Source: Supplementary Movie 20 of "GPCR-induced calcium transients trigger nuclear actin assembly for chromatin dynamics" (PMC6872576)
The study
The authors film living mouse NIH3T3 cells while adding receptor ligands or calcium-raising drugs, and ask whether actin in the nucleus responds and whether the formin INF2, an actin regulator, has any part in it.

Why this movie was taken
It is the add-back condition of a thrombin (0.2 U/mL) set that also has a control-siRNA movie and an INF2-siRNA movie. Cells received INF2 siRNA (AlexaFluor 647-tagged, targeting the 3'-UTR) plus BFP-INF2-CAAX. All stably express nAC-GFP (grey), a nuclear-targeted actin nanobody; some also express AC-mCherry-NES (red), an actin probe kept out of the nucleus. Left panel: grey alone; right: grey and red merged. The BFP and siRNA labels (green and magenta in the related still figure) are not evident in the frames seen, so which cells carry them is unsure. Clock in min:s, 00:00 to 02:40, about 5 s per frame; thrombin is probably added at zero, as in related movies. Scale bar probably 20 µm, as in related movies.

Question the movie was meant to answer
After thrombin, does the nuclear or cytoplasmic actin signal change in these cells, and if so when, where and in which cells?

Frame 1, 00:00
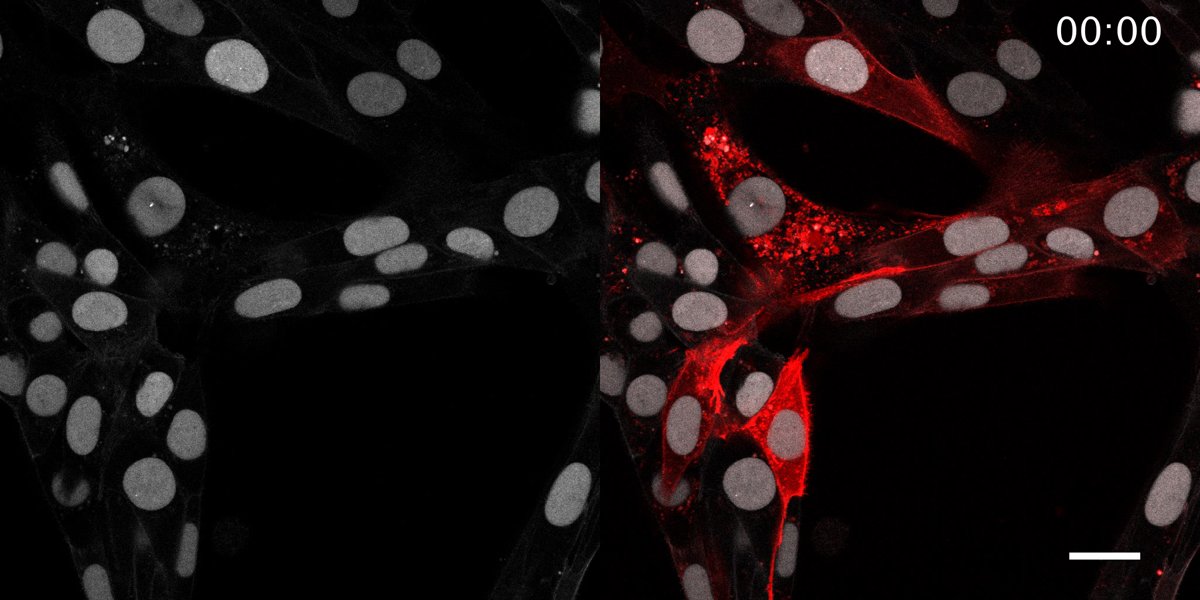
These NIH3T3 fibroblasts keep actin in two pools, a cytoplasmic one forming cortex and stress fibres and a nuclear one that is mostly unassembled at rest. Thrombin cleaves PAR receptors, which in fibroblasts signal through Gq and IP3 to release calcium from the ER. In other cells, raised calcium activates the formin INF2, whose CAAX form sits on the ER, continuous with the outer nuclear membrane, and drives a brief burst of actin assembly there. Here the siRNA targets the 3'-UTR of endogenous INF2, which the BFP-INF2-CAAX construct presumably lacks, so the test is whether that isoform alone restores a response. Which cells carry it cannot be told here.

The cells look unstimulated. nAC-GFP fills the nuclei almost evenly, without a filament network or bright rim, as expected if the nanobody mainly reports diffuse actin. One large round nucleus already holds a compact bright spot, perhaps a pre-existing actin aggregate or short rod, so it should not later be counted as a response. AC-mCherry-NES marks cortex and fibre bundles in a few spread cells, with no perinuclear ring. In the cell with the spot, it lies mostly in cytoplasmic puncta, probably vesicles or probe aggregates, making that cell a poor reporter of cytoplasmic filaments.

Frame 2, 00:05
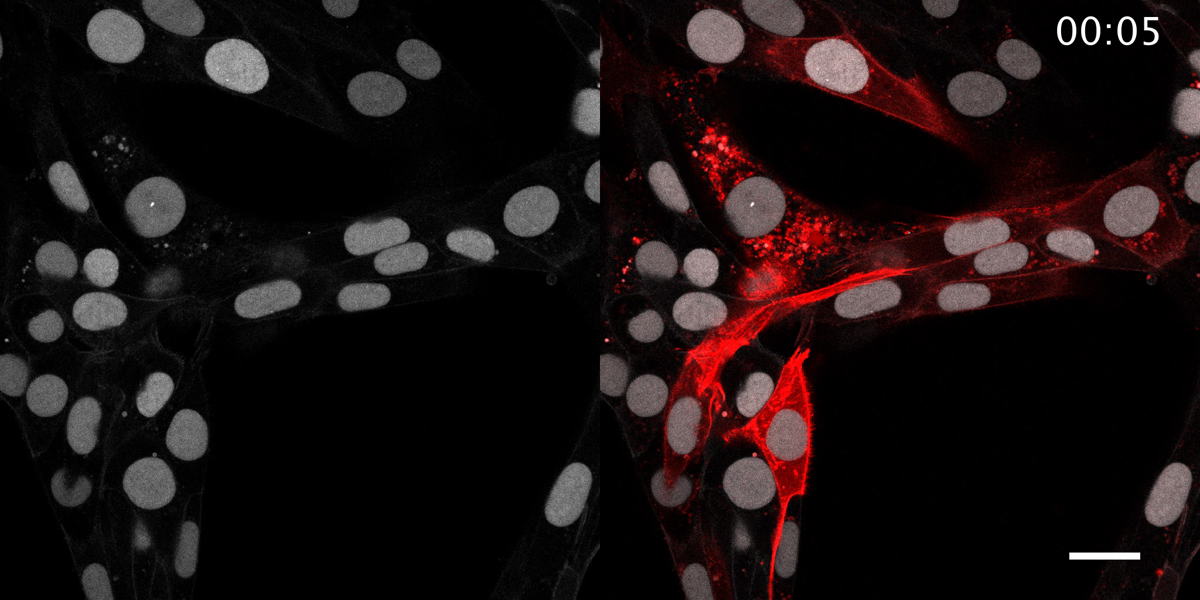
No actin response to thrombin is convincing yet, in the nucleus or the cytoplasm. The nuclei still hold nAC-GFP as an even fill, with no filaments or bright rim, so their actin is probably still mostly unassembled. The compact nuclear spot persists in the same cell, as expected of a stable, pre-existing structure.

AC-mCherry-NES brightens along the elongated cell at the junction of the cell strands, by about half over its main run of stress fibres. The edge and tail of the triangular cell below it brighten as well, blurred nuclei come into view nearby and many nuclear outlines change slightly. Gains this widespread in a single step fit a focus shift, perhaps from adding the drug, better than new assembly. The fibres also lie along the cell's length, whereas INF2 activity on the ER would be expected to build actin around the nucleus, and no such ring is visible.

Five seconds may simply be too early: thrombin must reach the cells, cleave its receptors and raise calcium before INF2 could act.

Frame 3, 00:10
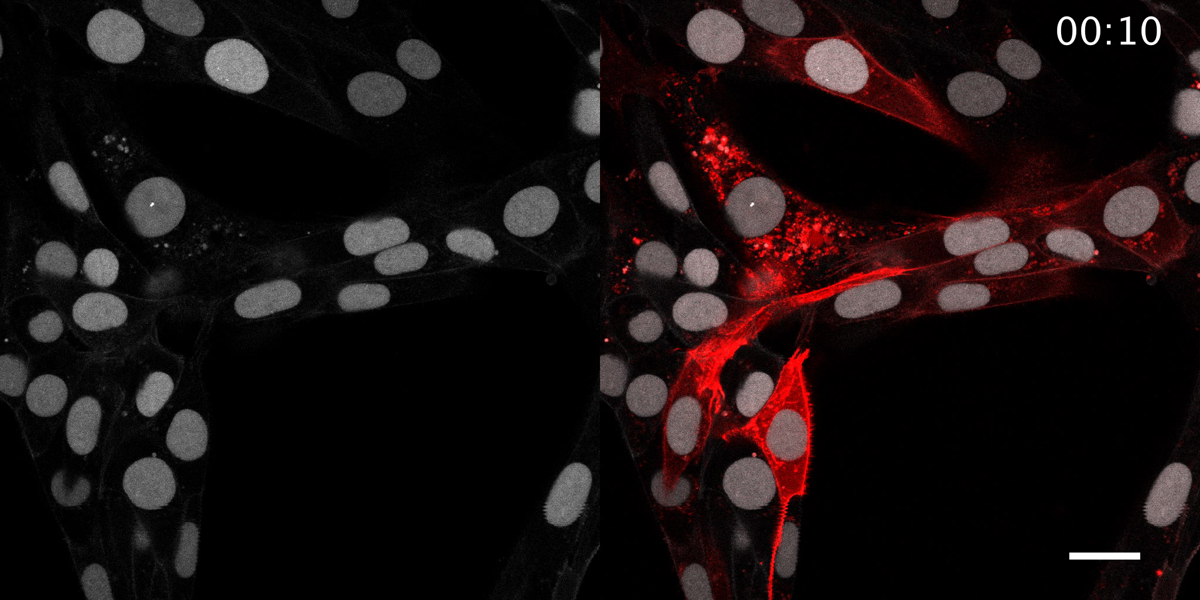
The cells still show no actin response that can be attributed to thrombin. nAC-GFP remains an even fill in the nuclei, including those of cells with clear AC-mCherry-NES signal, so there is no sign that nuclear actin is assembling into filaments. The compact spot in the large round nucleus is unchanged, which further supports a stable structure that was there before the movie.

In the cytoplasm, the elongated cell's stress fibres stay about as dense as five seconds ago. A continuing build-up would support thrombin-driven assembly, so this plateau fits the earlier focus explanation better. AC-mCherry-NES forms no ring around any nucleus, where ER-bound INF2-CAAX would be expected to act.

Saw-toothed edges on cells low in the field suggest the sample was jolted mid-scan, possibly by adding the drug. If so, thrombin may only now be reaching its receptors, and the lack of response says nothing yet about INF2-CAAX.

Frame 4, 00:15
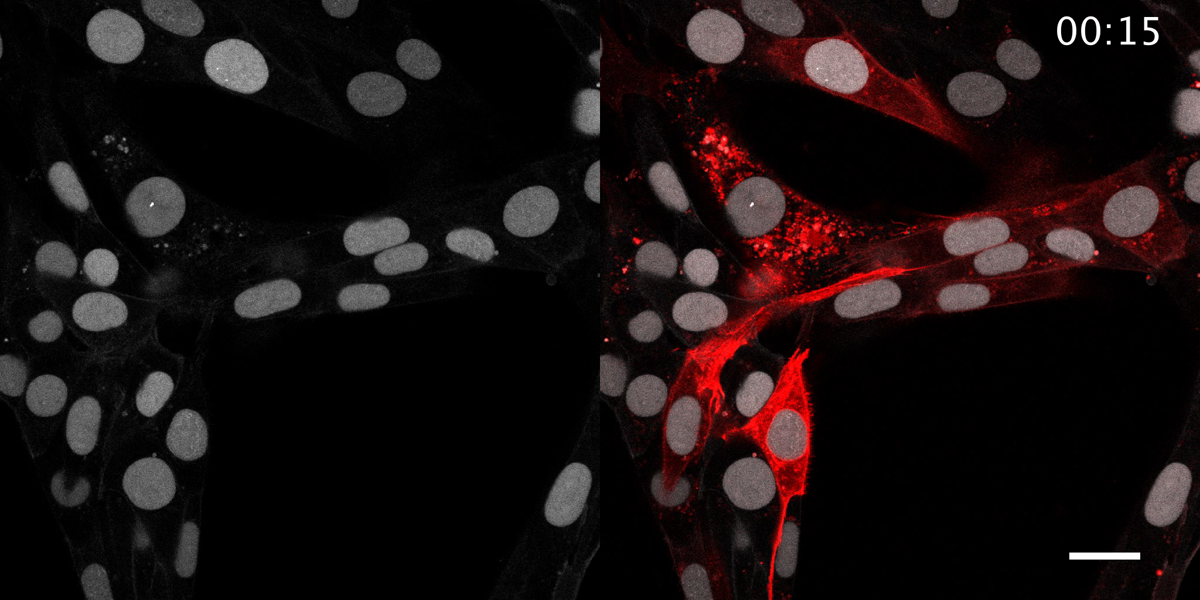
Several cells begin to respond together, about 15 seconds into the movie. The strongest is the triangular cell at the lower edge of the strand junction: AC-mCherry-NES fills its cytoplasm and brightens around the nucleus, its free-edge cortex stands out less, and its nAC-GFP turns from an even fill to a faint grain, the likely onset of filament assembly in the nucleus. Two nuclei cut by the field border, one beside the spread cell across the gap and one at the end of the cell column below, turn grainy in the same step.

In the spread cell itself, and most clearly in the cell at the far end of the horizontal strand, AC-mCherry-NES brightens around the nucleus and fades at the cell edge, while the nuclear fill stays even. This matches the calcium-driven exchange of cortical for ER-associated actin made by INF2 in other cells (PMC5140269), though neither calcium nor INF2-CAAX is visible here.

A focus shift is unlikely, because nuclear edges stay equally sharp and most other nuclei stay even.

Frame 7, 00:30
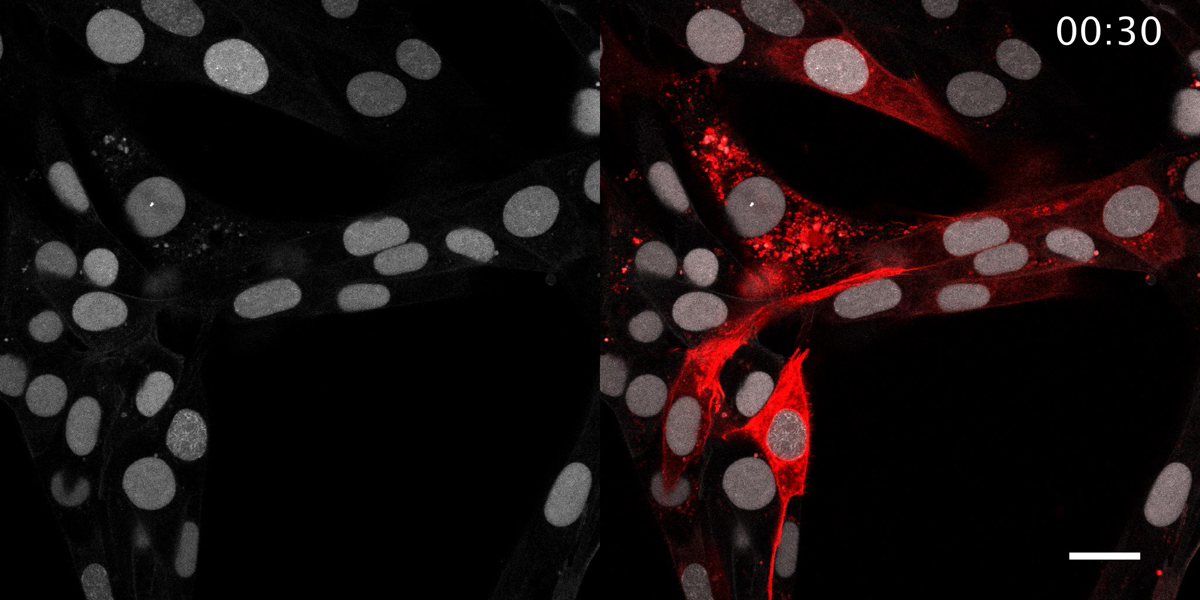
The responding cells build actin over these 15 seconds, and the triangular cell does so in both compartments. Its AC-mCherry-NES fills the darker gaps around the nucleus slightly ahead of the nuclear change, and by 00:30 its nAC-GFP has coarsened from faint grain through bright points to a mesh of short strands through the nuclear interior. The two border nuclei pass through the same change, and by about 00:25 a fourth nucleus, in the weakly labelled cells beyond the spread cell, shows coarse strands too. These three cells carry little or no AC-mCherry-NES, so their cytoplasm cannot be read.

The cell at the strand end now has a distinct perinuclear ring, and its nucleus and the spread cell's stay even, so cytoplasmic assembly can occur without a visible nuclear mesh. ER-bound INF2-CAAX could drive the perinuclear part. For the nuclear part, INF2 has been found with SUN2 at the inner nuclear membrane in a calcium-dependent way (PMC11549082), which offers a route.

The triangular cell's outline and nuclear size barely change, so assembly drawing the probes onto new filaments fits better than contraction. The elongated cell's stress fibres change little.

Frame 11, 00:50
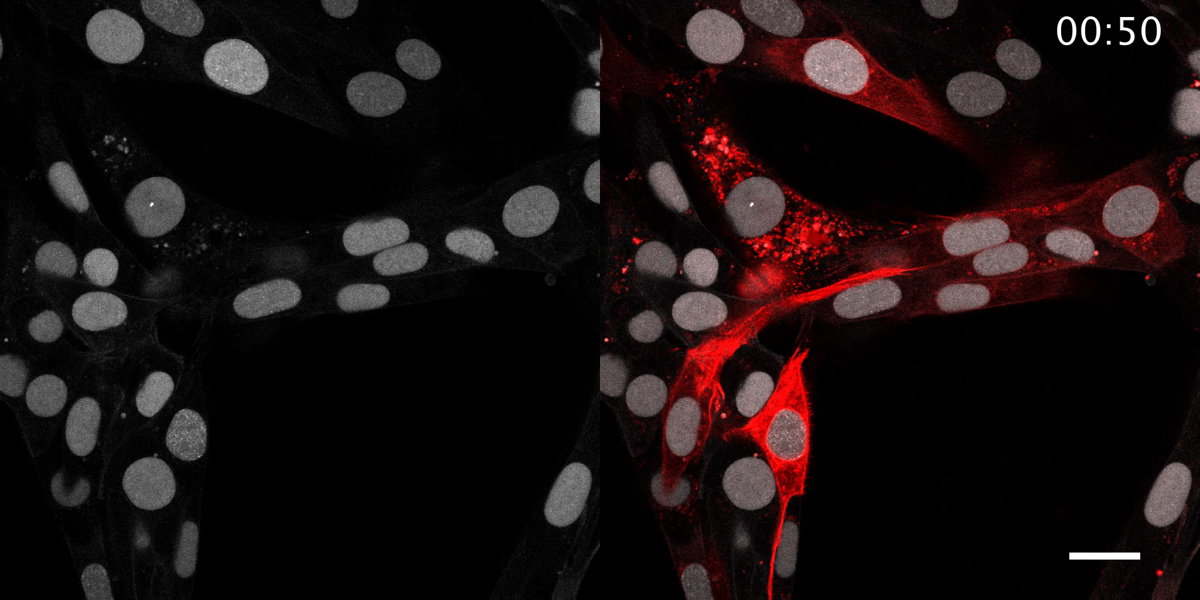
Nuclear actin has passed its peak in the responding cells, but at different rates. The triangular cell keeps most of its nAC-GFP mesh: contrast eases after about 00:35 and then holds, leaving roughly four-fifths of the peak gain at 00:50. Its nuclear signal also shifts slightly toward the rim, so some remaining filaments may lie near the envelope. The nucleus beyond the spread cell has lost about half its strand contrast, and the two border nuclei are only beginning to smooth. The nanobody is probably returning to the diffuse pool as filaments depolymerise; bleaching would dim a nucleus rather than smooth its texture, and nuclear edges stay sharp.

The cytoplasm shows no matching decline. AC-mCherry-NES stays at its maximum around the nuclei of the triangular, spread and strand-end cells, and the edges of the latter two remain faded. Perinuclear filaments are therefore still being maintained while nuclear disassembly has started.

No further nucleus clearly joins in. The elongated cell's stress fibres change little, and the compact spot in the large round nucleus persists.

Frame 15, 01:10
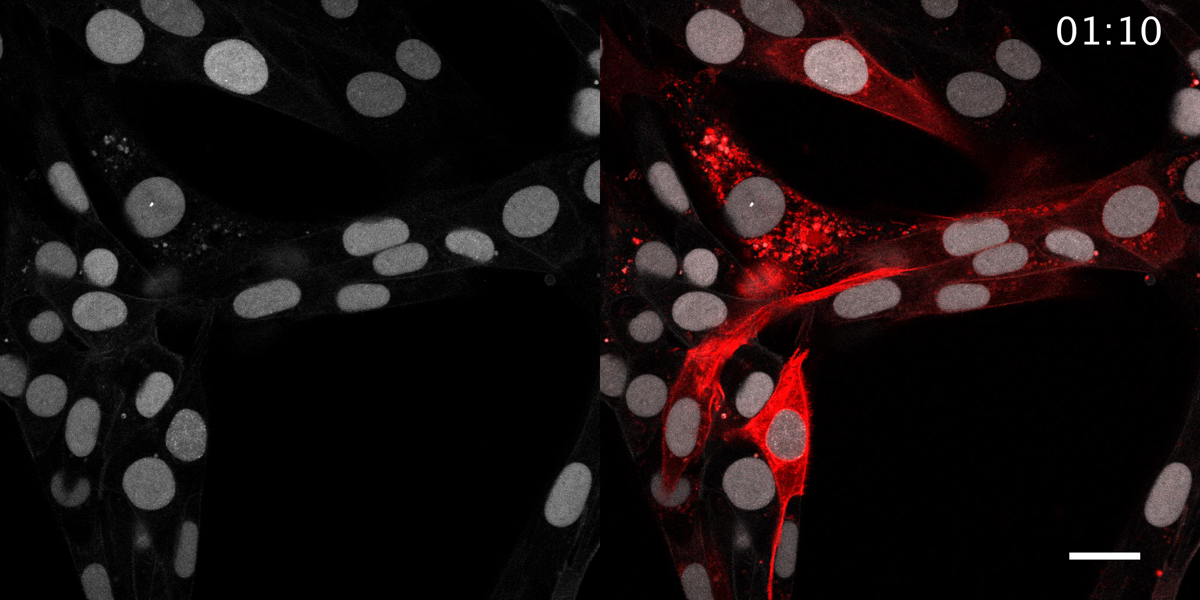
The responding nuclei continue to dismantle their actin, and the triangular cell is the slowest. Its nAC-GFP mesh holds almost unchanged until about 01:00 and then weakens, leaving grain, short strands and bright points at 01:10, about half the peak contrast. The nucleus beyond the spread cell is even by about 01:00 and the two border nuclei are nearly even by 01:10. The triangular cell built the strongest mesh, so more filament, or a longer activating signal, could explain its lag.

The cytoplasm is now relaxing too. AC-mCherry-NES starts to fall around the nuclei of the triangular, spread and strand-end cells from about 01:00, and their edges begin to brighten again, as expected if perinuclear filaments are depolymerising and cortex is recovering.

Falling calcium, and with it less formin activity, could explain both declines, though neither is measured here. No new nucleus gains filaments, and the elongated cell's stress fibres change little.

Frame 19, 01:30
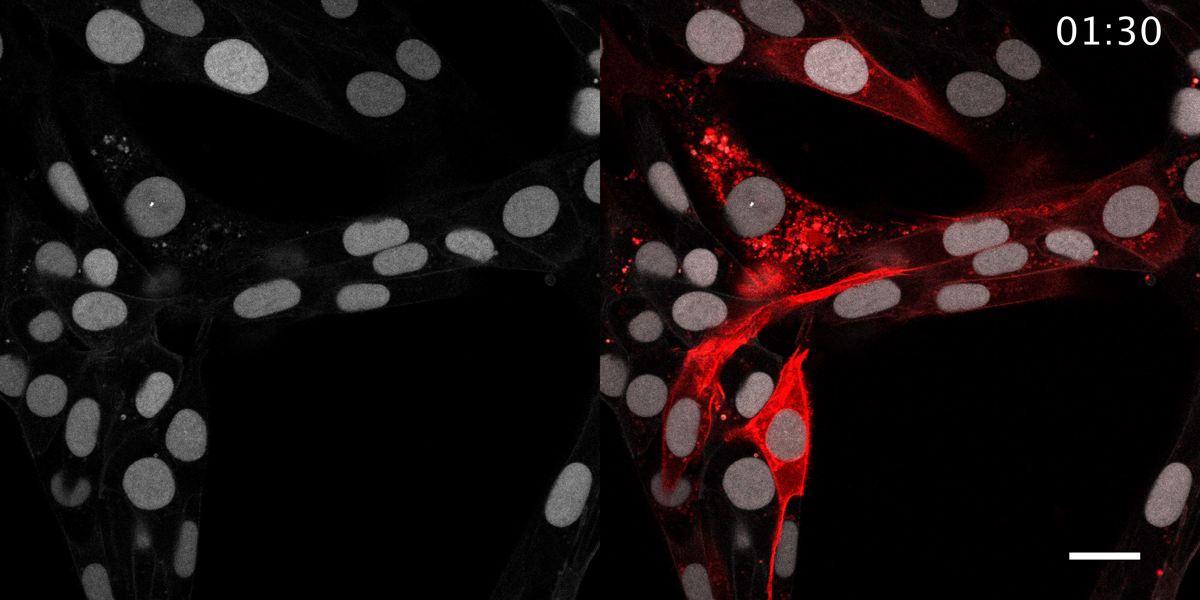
The cytoplasmic actin burst is now coming apart in every cell that showed one. In the triangular cell AC-mCherry-NES falls around the nucleus to about half its gain, and below the nucleus the uneven clumps of the response smooth into a dim, even haze. Its cortex, with the fine spikes it carried from the start, stands out again, mainly because the cytoplasm behind it has dimmed. In the strand-end cell the perinuclear ring is fading and the cell edge has largely recovered, and the spread cell changes in the same direction. Perinuclear filaments are probably depolymerising, and the freed actin may be rebuilding the cortex. In other cells the INF2-dependent actin "reset" reverses in this way within about two minutes (PMC5140269).

In the triangular nucleus most nAC-GFP strands fade by about 01:20, leaving a nearly even fill with only faint grain and a few specks; the other responding nuclei are already even. Nuclear actin thus leads cytoplasmic actin in disassembly by roughly 15 seconds in this cell, which does not exclude a shared upstream signal such as falling calcium. No new nucleus assembles filaments.

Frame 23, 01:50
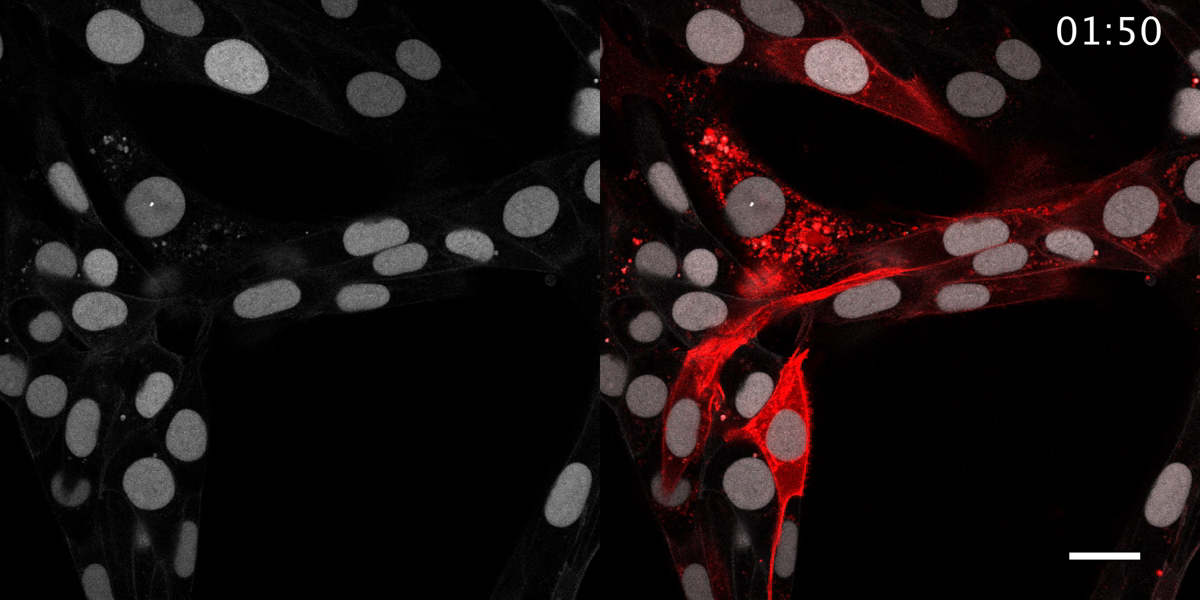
The triangular cell has essentially finished its nuclear actin burst. The last faint nAC-GFP specks of 01:30 are lost in the following 10 to 15 seconds, leaving a fill about as even as in neighbouring nuclei. The nanobody has probably returned to mostly unassembled actin, although filaments too short or sparse to resolve could remain. Nuclear size and outline are unchanged, so the whole cycle of about 15 seconds' assembly and over a minute's disassembly ran without visible damage to the envelope.

The cytoplasm completes its return as well. AC-mCherry-NES falls the last step around the triangular nucleus and levels off by about 01:45, the perinuclear ring of the strand-end cell is almost gone, and cell edges have largely regained their signal. This fits recovery of cortical actin once perinuclear filaments are lost.

No second burst begins in any of the responding cells, and no further nucleus assembles filaments, so thrombin has produced a single, nearly synchronous pulse in a minority of cells. The large round nucleus keeps its compact spot, unlike the transient meshes.

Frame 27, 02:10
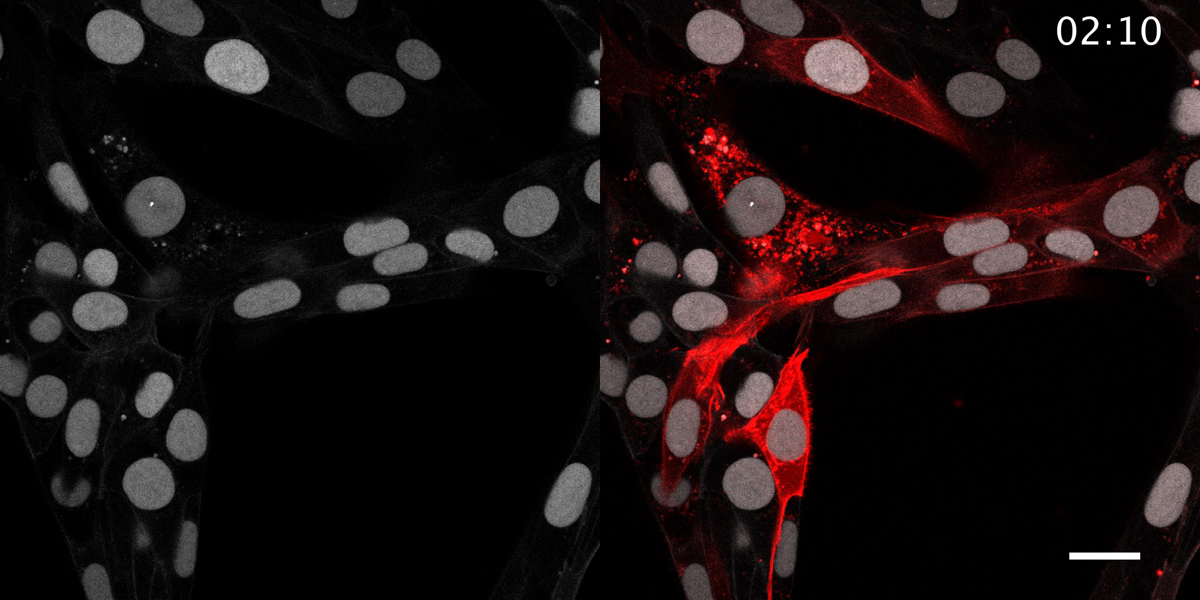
The triangular cell has settled into its post-burst state and does not respond again over these 20 seconds. Its nucleus keeps an even nAC-GFP fill, so the nuclear actin released from the mesh is probably staying unassembled. AC-mCherry-NES still marks the spiky free-edge cortex and leaves the area below the nucleus dim. The recovery of cortical actin suggested at 01:50 therefore seems to have levelled off, although the strong signal could hide slow changes.

Thrombin presumably remains in the medium, so the lack of a second burst would fit cleaved PAR receptors desensitising or calcium stores not releasing again. Neither is measured here.

No other nucleus assembles filaments, and the elongated cell's stress fibres hold steady. In the large cell with the nuclear spot, small AC-mCherry-NES puncta shift slightly among larger, nearly stationary ones, as vesicles would, without forming filaments. The spot itself persists.

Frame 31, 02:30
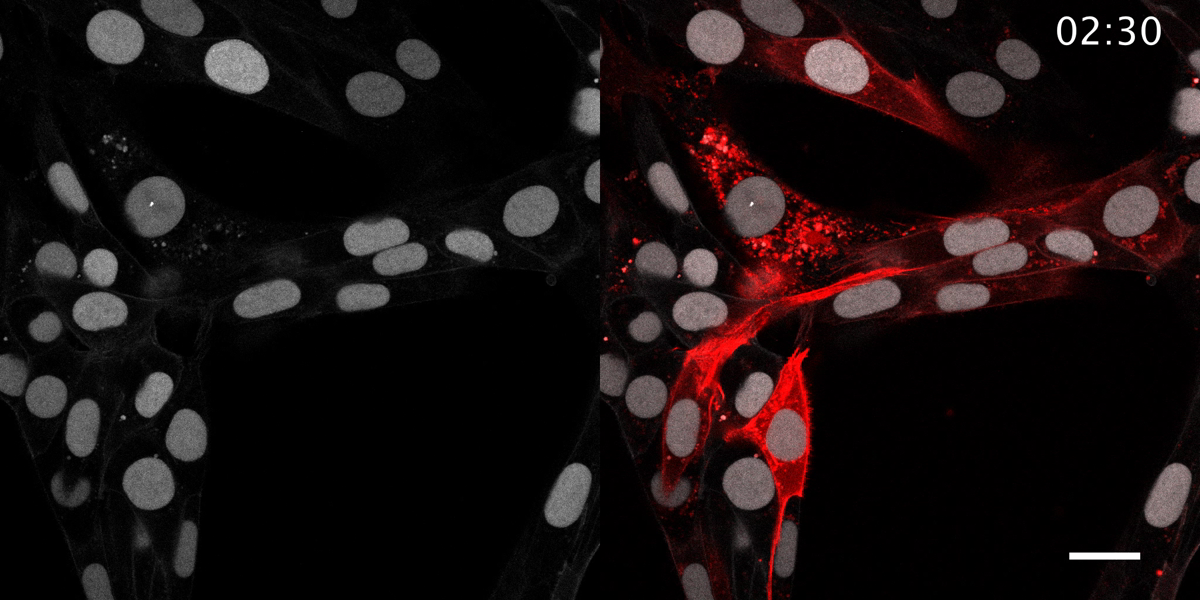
The cells that responded stay in their post-burst state, with no visible change in either actin pool over these 20 seconds. nAC-GFP fills the triangular nucleus and the other three responding nuclei evenly, and AC-mCherry-NES keeps its edge-weighted pattern in the triangular, spread and strand-end cells. No other nucleus assembles filaments, and the elongated cell's stress fibres hold steady.

Only four of about 29 measurable nuclei formed filaments. By the same texture criterion, about 20 of 44 nuclei respond in the companion control-siRNA movie and none of 45 in the INF2-siRNA movie, so a partial return of the response fits rescue by INF2-CAAX in cells that took up the construct. Leftover endogenous INF2 after uneven knockdown could produce the same bursts, and three of the four nuclei lie in cells with little or no AC-mCherry-NES, so that label does not identify rescued cells. Nor does a cytoplasmic response predict a nuclear one, since the strand-end and spread cells made perinuclear actin without a visible mesh. The BFP and siRNA labels would be needed to separate these possibilities.

